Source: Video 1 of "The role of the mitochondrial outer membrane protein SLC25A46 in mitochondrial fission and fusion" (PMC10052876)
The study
The authors use immortalised human fibroblasts, including SLC25A46 knock-out cells and cells carrying disease variants, to ask what this protein does in mitochondrial shape, dynamics and lipid content.

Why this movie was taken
It is the full-field live recording of fibroblasts stably overexpressing SLC25A46 tagged with GFP (green). Mitochondria are stained with MitoTracker Deep Red (shown white). No variant or drug treatment is mentioned; the paper does not say clearly whether the tagged protein was put into control or knock-out fibroblasts. There is a single panel with both channels merged, imaged on a spinning disk confocal with a 100x objective. The caption gives one image every 0.5 s for 1 min, but the file has 91 frames, so the exact time per frame is unsure. No clock or scale bar is visible in the first and last frames.

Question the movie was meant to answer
Where is the SLC25A46-GFP signal on the mitochondria, and how does it relate to changes in the mitochondrial network over time?

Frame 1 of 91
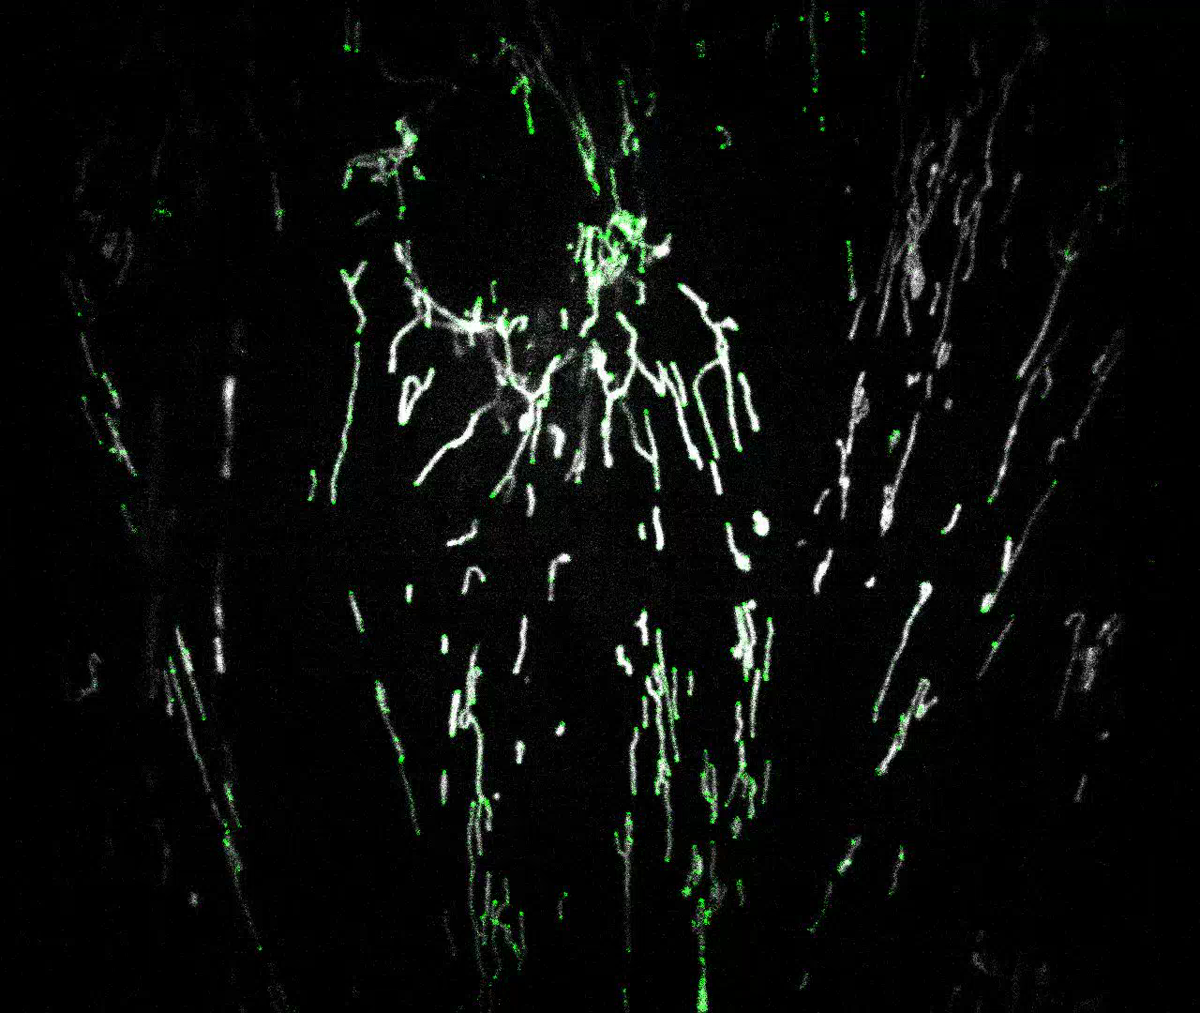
These human fibroblasts continually remodel their mitochondria: tubules divide when DRP1 constricts them, and rejoin when mitofusins fuse the outer membranes and OPA1 fuses the inner ones. SLC25A46 sits in the outer membrane. It belongs to a carrier family but resembles yeast Ugo1, a fusion factor, and other work links it to MFN2, OPA1, the cristae-organising MICOS complex and lipid transfer from the ER. Its loss elongates mitochondria in several studies, so its place between fusion and fission is unsettled. The movie asks whether SLC25A46-GFP marks the sites where the network changes.

At the start, the mitochondria form a mixed population. Branched tubules radiate from a dense cluster, probably near the nucleus; short, separate rods lie beyond them, and long, roughly parallel tubules run through the outlying cytoplasm, probably along microtubules. MitoTracker fills these tubules, which suggests they are polarised at loading. SLC25A46-GFP is uneven: it gathers in spots at many tubule tips, at some branches and at intervals along thin tubules, and is dense in the cluster. Strong MitoTracker signal could mask GFP in the merge, so its apparent absence from the brightest tubules is uncertain. A tip focus could mark a past division or a future fusion; one frame cannot tell which.

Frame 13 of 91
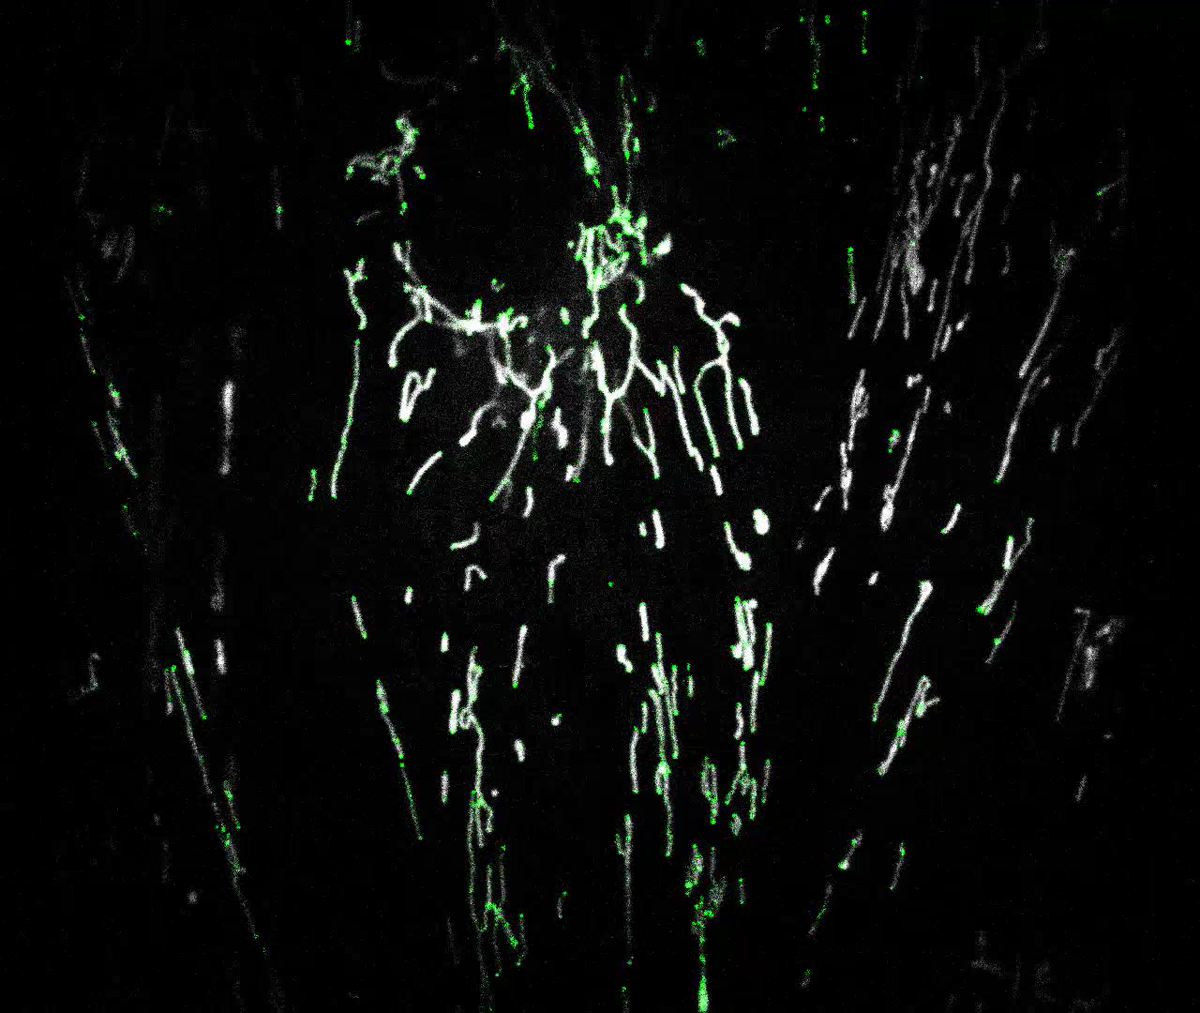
Two mitochondrial tubules divide during this interval, and SLC25A46-GFP marks both sites before they break. On the edge of the central branched network, one tubule is continuous through frame 5 and cut at frame 6. The gap then widens as the outer piece moves away, so this looks like a true scission followed by transport, probably by a microtubule motor. A GFP focus sits at the bend where the cut falls from frame 1 to frame 5, then stays on the new end of the outer piece. The inner end shows little GFP, though its strong MitoTracker signal could hide some. In a thin peripheral tubule, one large focus resolves into two by frames 9–11, and a MitoTracker gap opens between them by about frame 13, so each new end keeps a focus. The likely cutter is DRP1, often at an ER contact, but neither is labelled, and the foci do not show that SLC25A46 cuts.

The daughters keep their MitoTracker, so cutting caused no obvious depolarisation. Separately, a strand inside the network loses most of its dye between frames 8 and 13 while its GFP stays, probably a brief drop in inner-membrane potential. Most other GFP-marked tips and branches change nothing, so foci are also stable features.

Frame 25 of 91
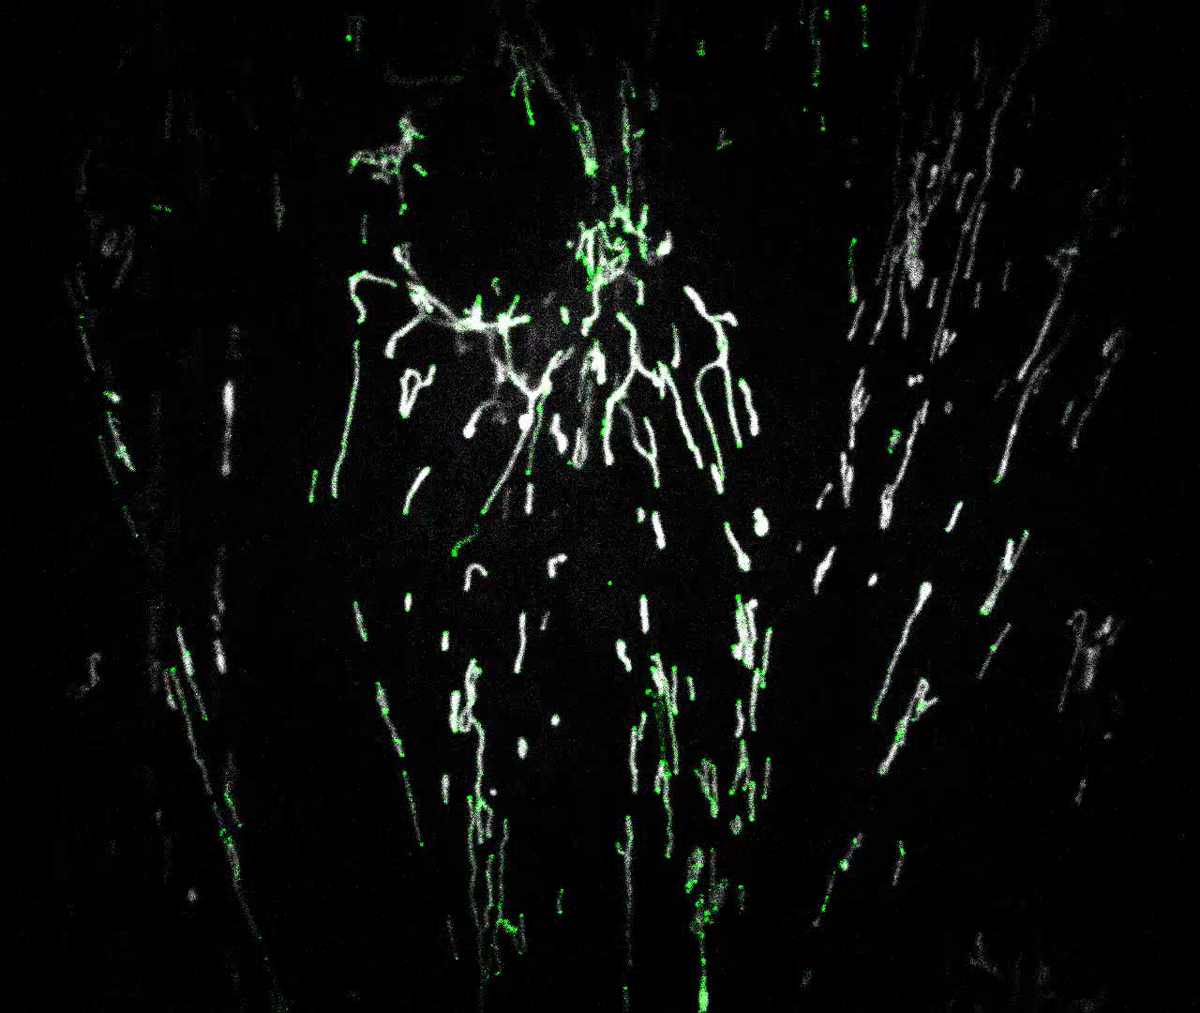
Single mitochondria now lose and regain MitoTracker independently of one another, probably through brief changes in inner-membrane potential. A short, curved mitochondrion just beyond a network tubule tip is strongly stained through frame 18, fades from frame 19 and has lost most of its dye by frame 21, while its SLC25A46-GFP remains in nearly the same place. The outer membrane therefore persists while the dye leaves. A reversible permeability transition could explain this; in mouse myotubes, light on a photosensitive dye can trigger such flickers (PMC4244163), so illumination may contribute here. Inside the network, the GFP-marked strand that lost its dye earlier begins to regain it from about frame 21, by repolarisation or fusion.

Dye loss reveals GFP along the whole curved mitochondrion, supporting the earlier caution that MitoTracker masks it: SLC25A46 is not confined to tips.

Farther out, a hooked rod sheds its dimmer end. A SLC25A46-GFP focus lies exactly at the bright–dim boundary at frame 13; the dye breaks there at frame 14, and the shed piece is clearly apart by frame 17, with GFP on its new end. This is another division with unequal daughters and a focus at the site beforehand.

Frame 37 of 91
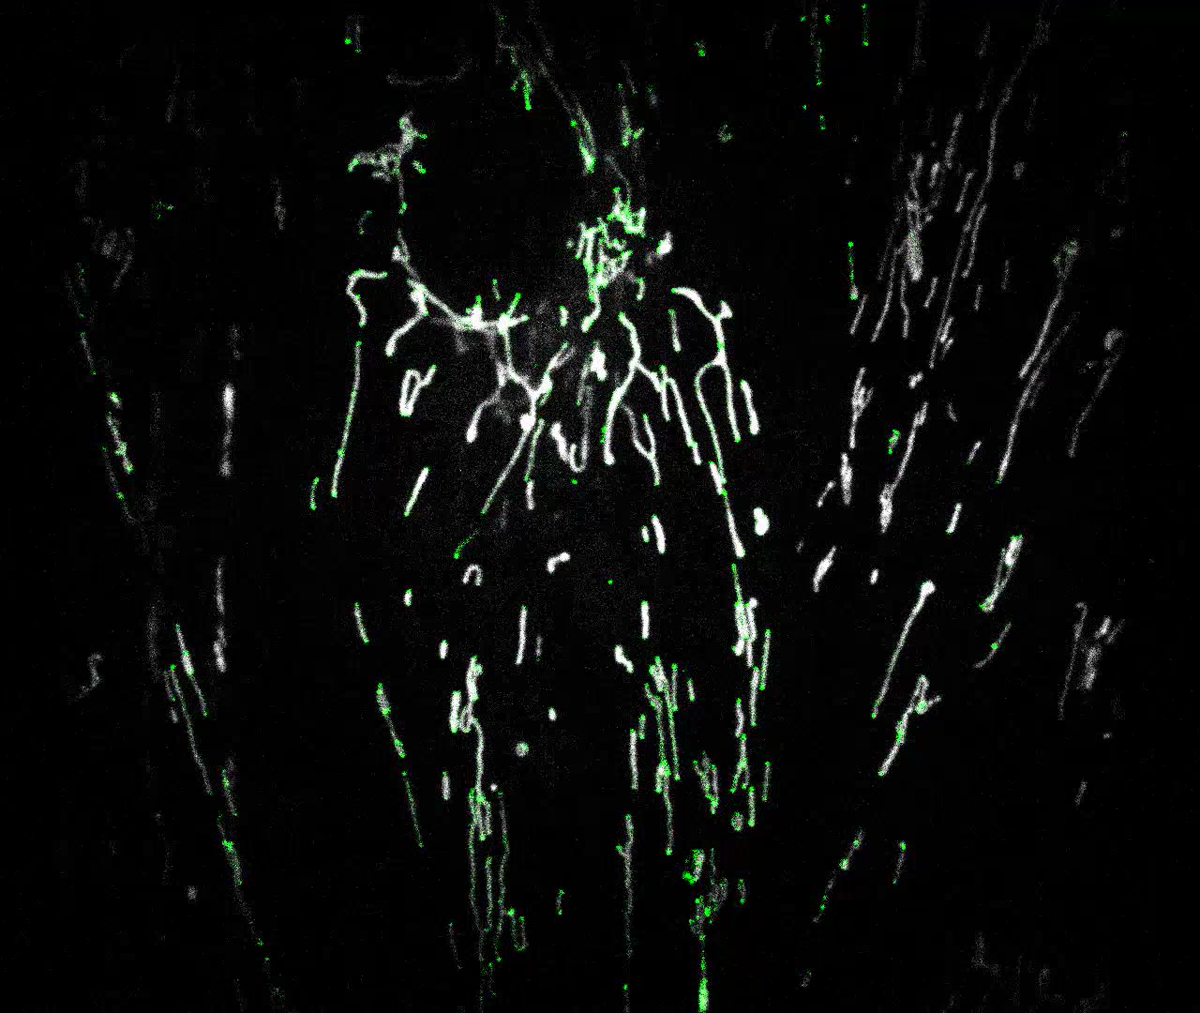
A mitochondrial rod now makes a tip contact at the network's edge, which could be docking or a brief fusion. The rod's near end thins and extends inward from frame 25, and from about frames 35–37 it meets the lower end of a thick rod that lies beside a long network tubule. The two partners overlap so closely that it is unclear which is touched. A SLC25A46-GFP focus leads on the rod's own tip before contact and sits at the junction afterwards, where mitofusins would tether the outer membranes. Both sides already hold MitoTracker, so matrix mixing cannot be shown, and many tips carry such foci without joining anything.

The strand inside the network keeps regaining dye. Its upper end is free by frame 37, and its GFP-marked lower tip reaches a short rod.

The curved, dye-poor mitochondrion keeps its SLC25A46-GFP and has straightened by frame 37, but a gap still separates it from the neighbouring tip, so there is no sign of rescue by fusion. Farther out, a short mitochondrion rounds up by frame 31 and has lost about a third of its dye by frame 37. Swelling followed by dye loss fits a permeability transition, though other causes are possible.

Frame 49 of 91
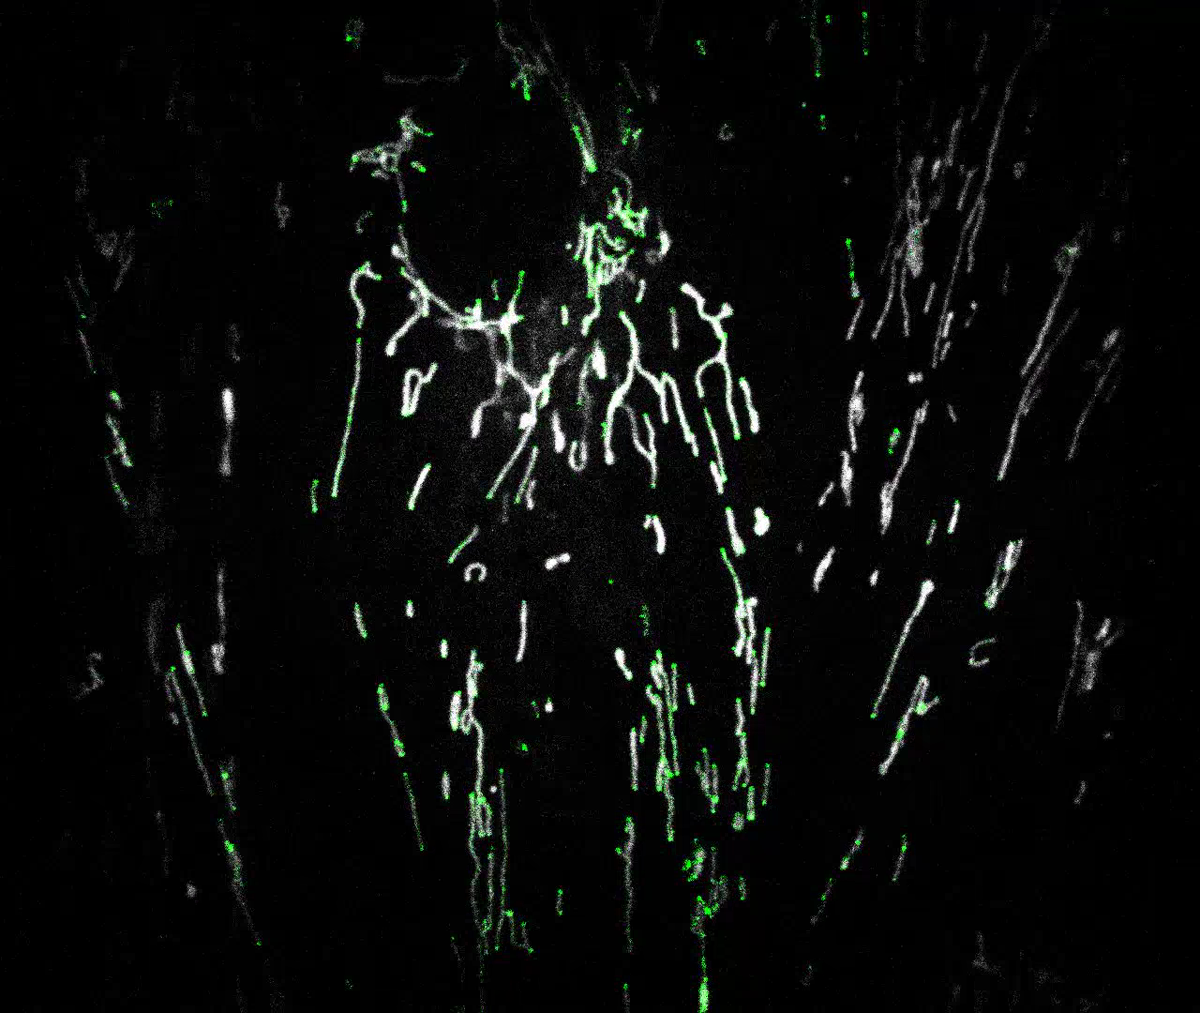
The rod's tip contact with the network's edge now ends: it still touches at frame 41, but a gap opens at frame 42 and persists. The rod withdraws with its SLC25A46-GFP focus still on its tip, so the focus belonged to the rod and was not left at the junction. This fits docking or a transient "kiss-and-run" fusion. The long network tubule beside it then divides higher up: continuous at frame 47, cut at frame 48. GFP lies along the outer side of the cut at frame 47 and marks the outer piece's new end afterwards. The dye-regaining strand also slides past the short rod it had touched, without joining it.

Membrane potential probably keeps fluctuating in single mitochondria. A short isolated rod loses half its dye by frame 43 and most by frame 45, leaving SLC25A46-GFP as separate spots. The rounded mitochondrion is almost dye-free by frame 43, leaving a compact GFP patch. The curved mitochondrion does the opposite: it regains MitoTracker steadily from about frame 38 although a gap separates it from its neighbour throughout, which favours repolarisation over fusion. Elsewhere a thin, weakly stained mitochondrion curls into a C by frame 43 without a clear change in its dye.

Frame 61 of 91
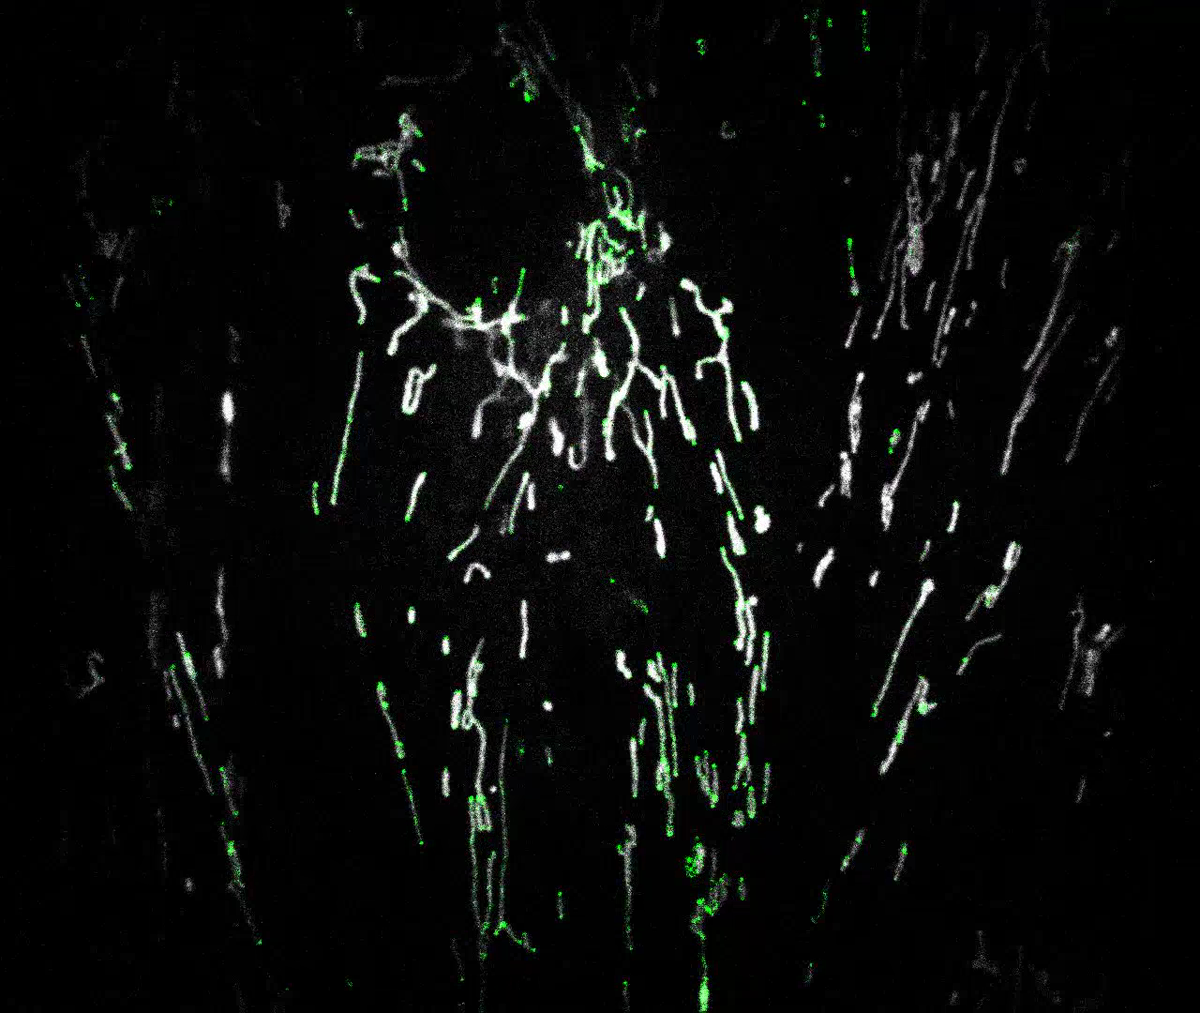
The two daughters of the divided network tubule now move apart while the network's core holds, probably because transport separates pieces after scission. The inner daughter stays attached to its branched segment and shortens into a hook. The outer daughter slides outward along the thick rod, and its gap from the hook, narrow at frame 49, is wide by frame 55. SLC25A46-GFP marks the outer daughter's new end and its leading tip, while the hooked end shows little, so the cut shared the visible GFP unequally, though MitoTracker could mask some. A focus at this end could belong to the division site or have gathered after sealing.

The strand that earlier lost and regained its dye also moves outward beside a short rod, with GFP at its leading tip.

Two C-shaped mitochondria open by about frame 53, one straightening into a bent rod and the other into an arch, so curling is reversible. A dye-poor mitochondrion near the centre comes to lie obliquely but does not regain MitoTracker, while its SLC25A46-GFP spots persist. Its depolarisation, if that is the cause, outlasts this interval, and no fusion rescues it. The curved mitochondrion, by contrast, is nearly back to its first dye level by frame 61.

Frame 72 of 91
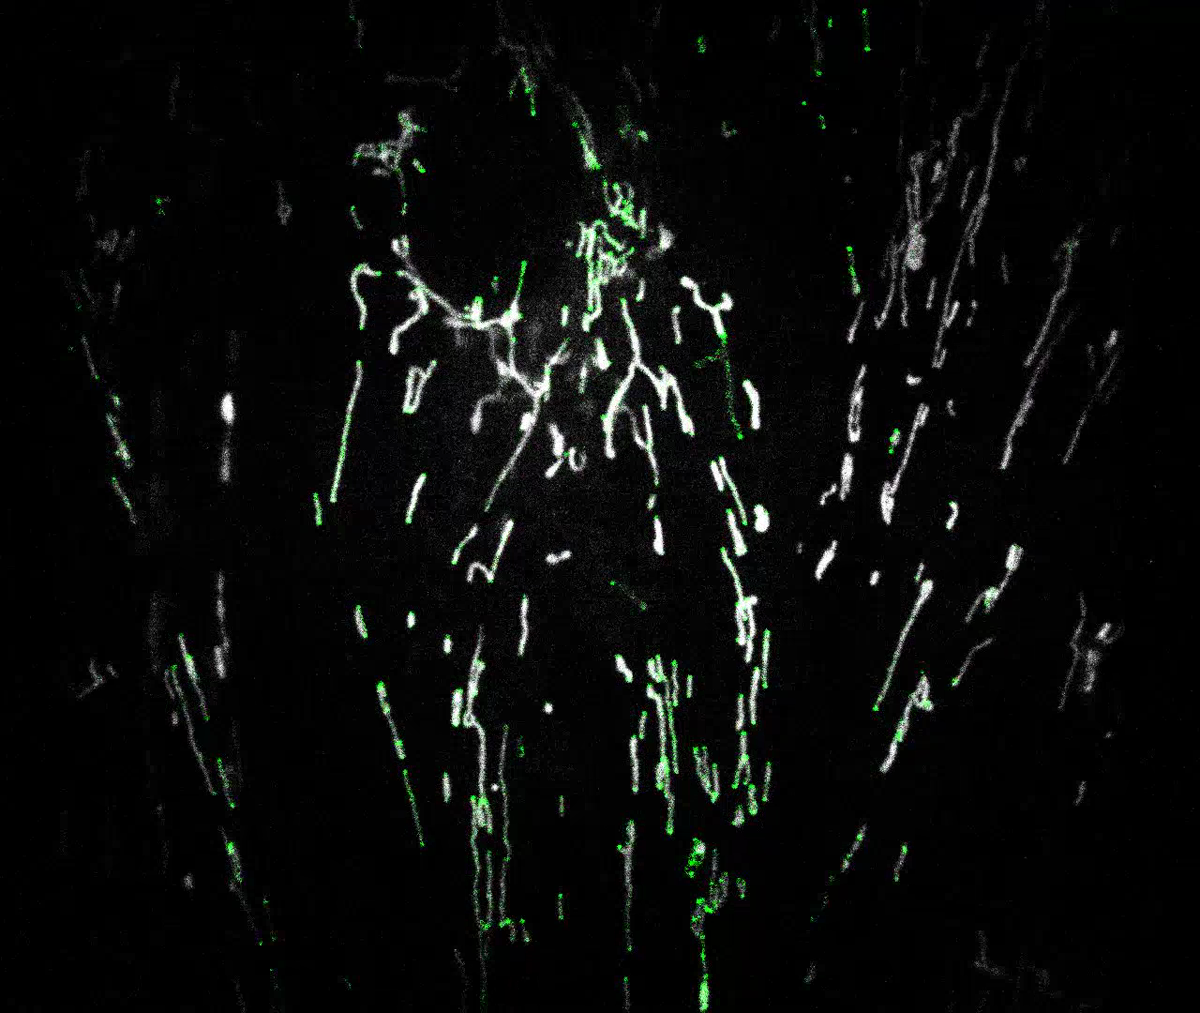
A whole branched segment at the network's edge now loses its membrane potential as one unit, the largest such loss so far. It is strongly stained through frame 65, has about half its dye at frame 67 and little by frame 72. It includes the hooked stump left by the earlier division. The tubule just above stays bright, with a sharp boundary between them, so the two matrices were probably already separated by inner-membrane division, even where the outer membrane looks continuous. SLC25A46-GFP marks that boundary, where a focus was already visible before the loss, as well as the branch and far tip, and also lines the unchanged arms. The focus fits a division site but does not show that SLC25A46 acts there.

Nearby, two adjacent rods travel in opposite directions, suggesting opposing motors. The long one, the former dye-losing strand, meets the end of the arched mitochondrion at frame 70 and stays in contact; SLC25A46-GFP leads on its tip and lies at the junction. The authors show this contact as a fusion event, but neither partner's dye level jumps, so matrix mixing is not shown. The short rod reaches a thick mitochondrion beside a U-shaped one, with GFP between them. The dye-poor central mitochondrion still has not recovered.

